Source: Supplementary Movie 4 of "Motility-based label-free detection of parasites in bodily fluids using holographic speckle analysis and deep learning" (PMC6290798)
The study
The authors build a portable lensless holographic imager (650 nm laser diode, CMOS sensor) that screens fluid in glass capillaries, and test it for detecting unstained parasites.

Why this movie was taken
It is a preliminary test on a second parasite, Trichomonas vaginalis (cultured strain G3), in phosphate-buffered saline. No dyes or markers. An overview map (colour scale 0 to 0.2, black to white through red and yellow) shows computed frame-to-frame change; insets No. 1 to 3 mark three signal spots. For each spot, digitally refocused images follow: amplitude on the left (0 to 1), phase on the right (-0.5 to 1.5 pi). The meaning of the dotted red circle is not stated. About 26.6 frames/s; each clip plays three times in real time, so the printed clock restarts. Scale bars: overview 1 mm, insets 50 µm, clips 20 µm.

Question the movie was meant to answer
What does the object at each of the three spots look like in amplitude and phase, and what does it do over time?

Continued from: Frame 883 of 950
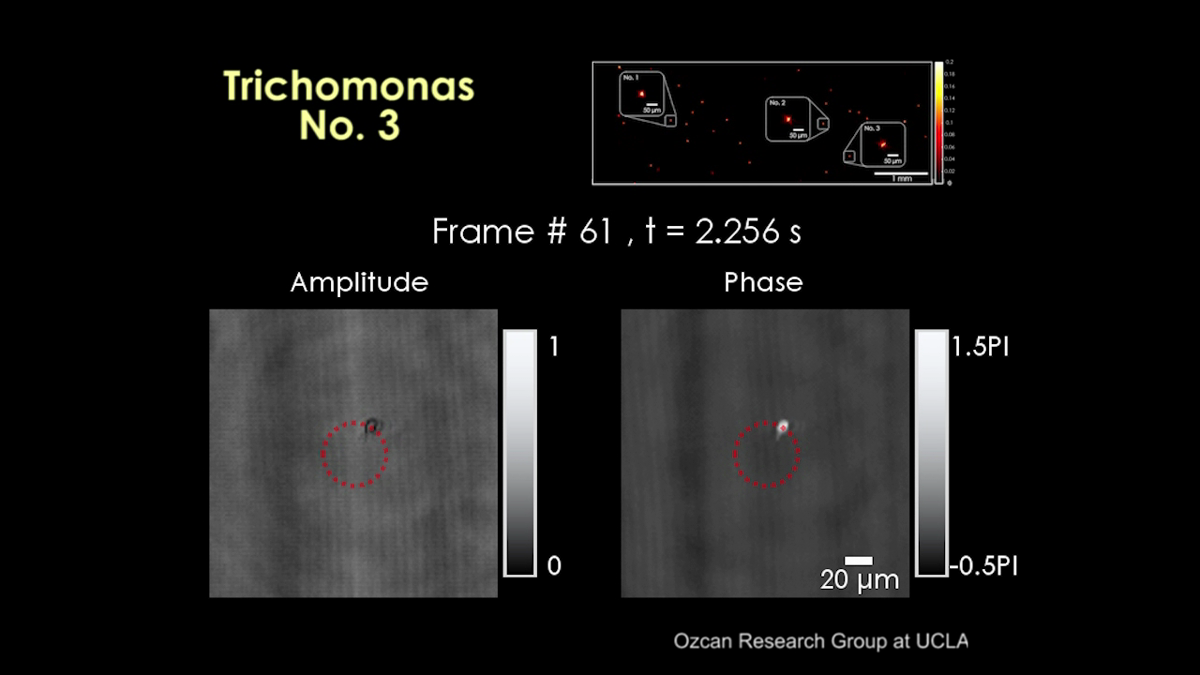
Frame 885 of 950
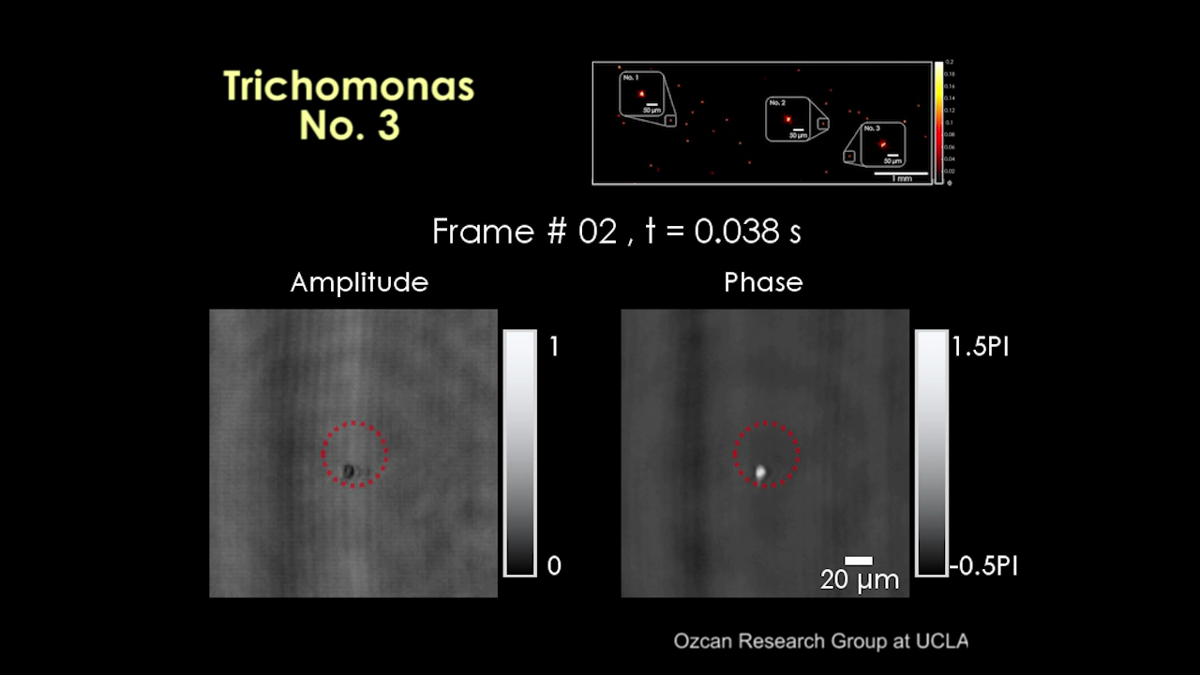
The *Trichomonas* at spot No. 3 has not reversed. Its clock has returned to 0.038 s, so the third play has begun and adds no evidence of repeated behaviour.

The two end states do help sort cell structure from scattered light. The narrow rear is present both times and lies behind the body along its track, and it followed the body axis through the turns in between, so it behaves as part of the cell. The faint arcs, by contrast, lie to one side of the cell's travel rather than ahead or behind. They are therefore more likely diffraction than flagella or an undulating membrane, although the body is steep in both views, so this test is weak.

The cell's net displacement is about 37 µm, against roughly 28 µm for No. 2 and 15 µm for No. 1. Thrust, depth angle or local drift may differ among the three; no passive particle is visible nearby to measure drift.

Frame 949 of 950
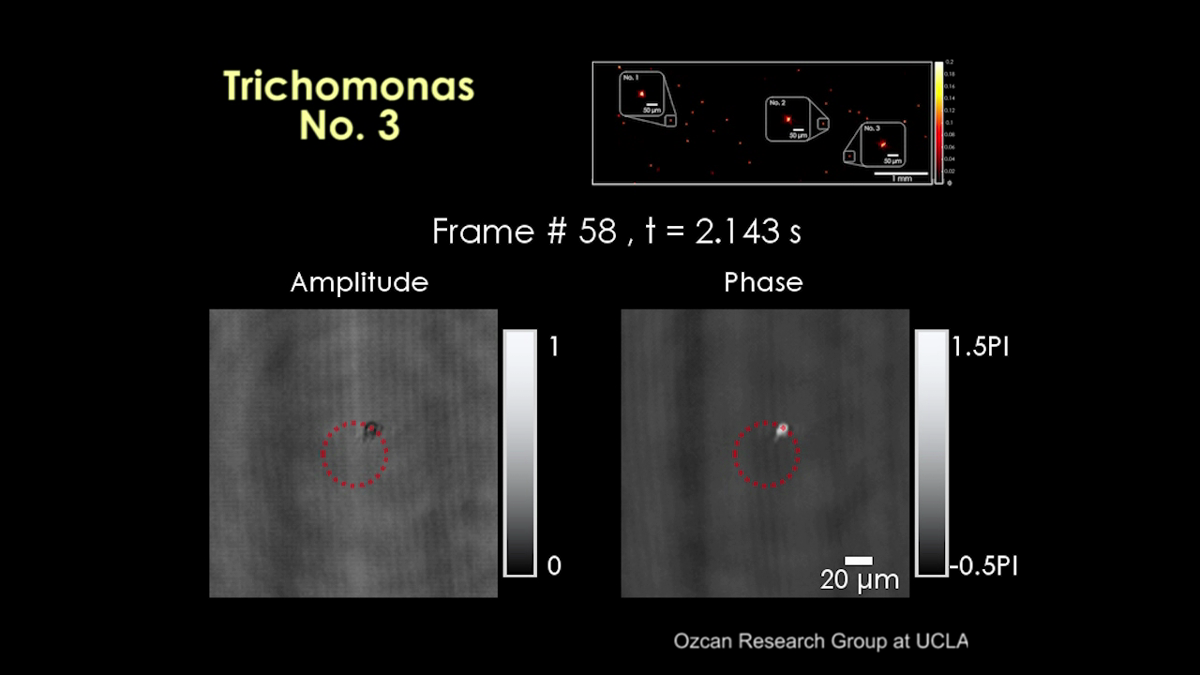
The *Trichomonas* at spot No. 3 adds no new behaviour in this third play, but its two turns differ in pace. The axis swings from steep to shallow by 0.7 s while the cell runs at about 20 to 25 µm/s, and swings back between 1.1 and 1.5 s at only about 11 µm/s. Turning therefore does not always slow it.

Pivoting may explain part of this. The bright, rounded front is what gets tracked, and a body this size swinging about its middle could move that front a few micrometres, adding to travel in the first turn and partly cancelling it in the second. Weaker flagellar thrust or travel in depth would also fit. The narrow end trails from start to finish, so the polarity reading holds.

All three marked signals now look like single, live, travelling cells, correcting the first guess of movement nearly in place. Each also jerks by about a micrometre several times a second, which is probably the trace of its propulsive strokes; the flagella making them remain unresolved.

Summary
*Trichomonas vaginalis* swims, as known from other work, by beating four front flagella and a recurrent flagellum that drives an undulating membrane [PMC12041511]. None of these is resolved here. The opening map (frames 1 to 125) reports motion, showing about thirty scattered spots, and the three refocused ones look like single, unpigmented cells whose dense cytoplasm delays light.

By printed clock, cell No. 1 shifts about 15 µm in 2.26 s, slowing around 0.8 to 1.4 s as its body becomes compact and phase-bright, probably tipping towards the light path. No. 2 zigzags about 28 µm in 2.2 s: almost no net progress until 0.35 s, then about 15 µm/s, about 10 µm/s at 1.1 to 1.5 s, and just under 20 µm/s to the end. No. 3 travels about 36 µm in 2.14 s with its rounded end leading and a narrow end trailing throughout. All three also jerk forward, back and sideways by about 1 µm, sometimes 2 µm, roughly three to five times a second. Replays add no independent behaviour. Uneven flagellar thrust probably steers these cells, though local drift and helical swimming in depth were not measured.

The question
The movie answers partly: clearly that each spot is one small moving object, less clearly how it moves. In amplitude, each has a dark, uneven rim around a paler interior; in phase, each is a bright body, roughly 8 to 15 µm long, with dark, probably phase-wrapped specks through most of No. 2's clip and only briefly in the others. No. 1 swims in jerks while its axis rocks to one side and then the other (frames 217 to 285), No. 2 zigzags as its axis rocks (485 to 551), and No. 3 swims rounded end first on a weaving path (749 to 813, repeated to 949). Flagella, undulating membrane and axostyle are not resolved, so the images support, but do not alone prove, *Trichomonas* identity or the propulsive mechanism.

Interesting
First, the cells jerk several times a second while their axes swing more slowly, over a second or more, with the heading changing in No. 2 and No. 3. The jerks are probably recoil from flagellar strokes; the slow swing could be helical swimming seen from the side, or steering by unequal strokes. I am confident that the jerks belong to the cells, because they differ from cell to cell, but unsure of their true rate at 26.6 frames/s. High-speed flagellar imaging, plus longer three-dimensional tracking with passive beads, would test this.

Second, pace varies within a run, and No. 2 slows before new headings; early on it jerks with almost no net progress. Thrust may fall or cancel during reorientation, but depth travel or pivoting could mimic this. Confidence is low to moderate. Measuring beat frequency and depth together in many cells would separate these.

Third, No. 3 trails a narrow end from start to finish and its outline alternates between broad and narrow. The trailing end may be the axostyle-bearing rear, and the alternation may mean rolling of a flattened body. I am fairly confident of the polarity, which a slight rear narrowing in No. 1 also suggests, but rolling is a guess. Live tubulin labelling and tomographic phase imaging would test both.

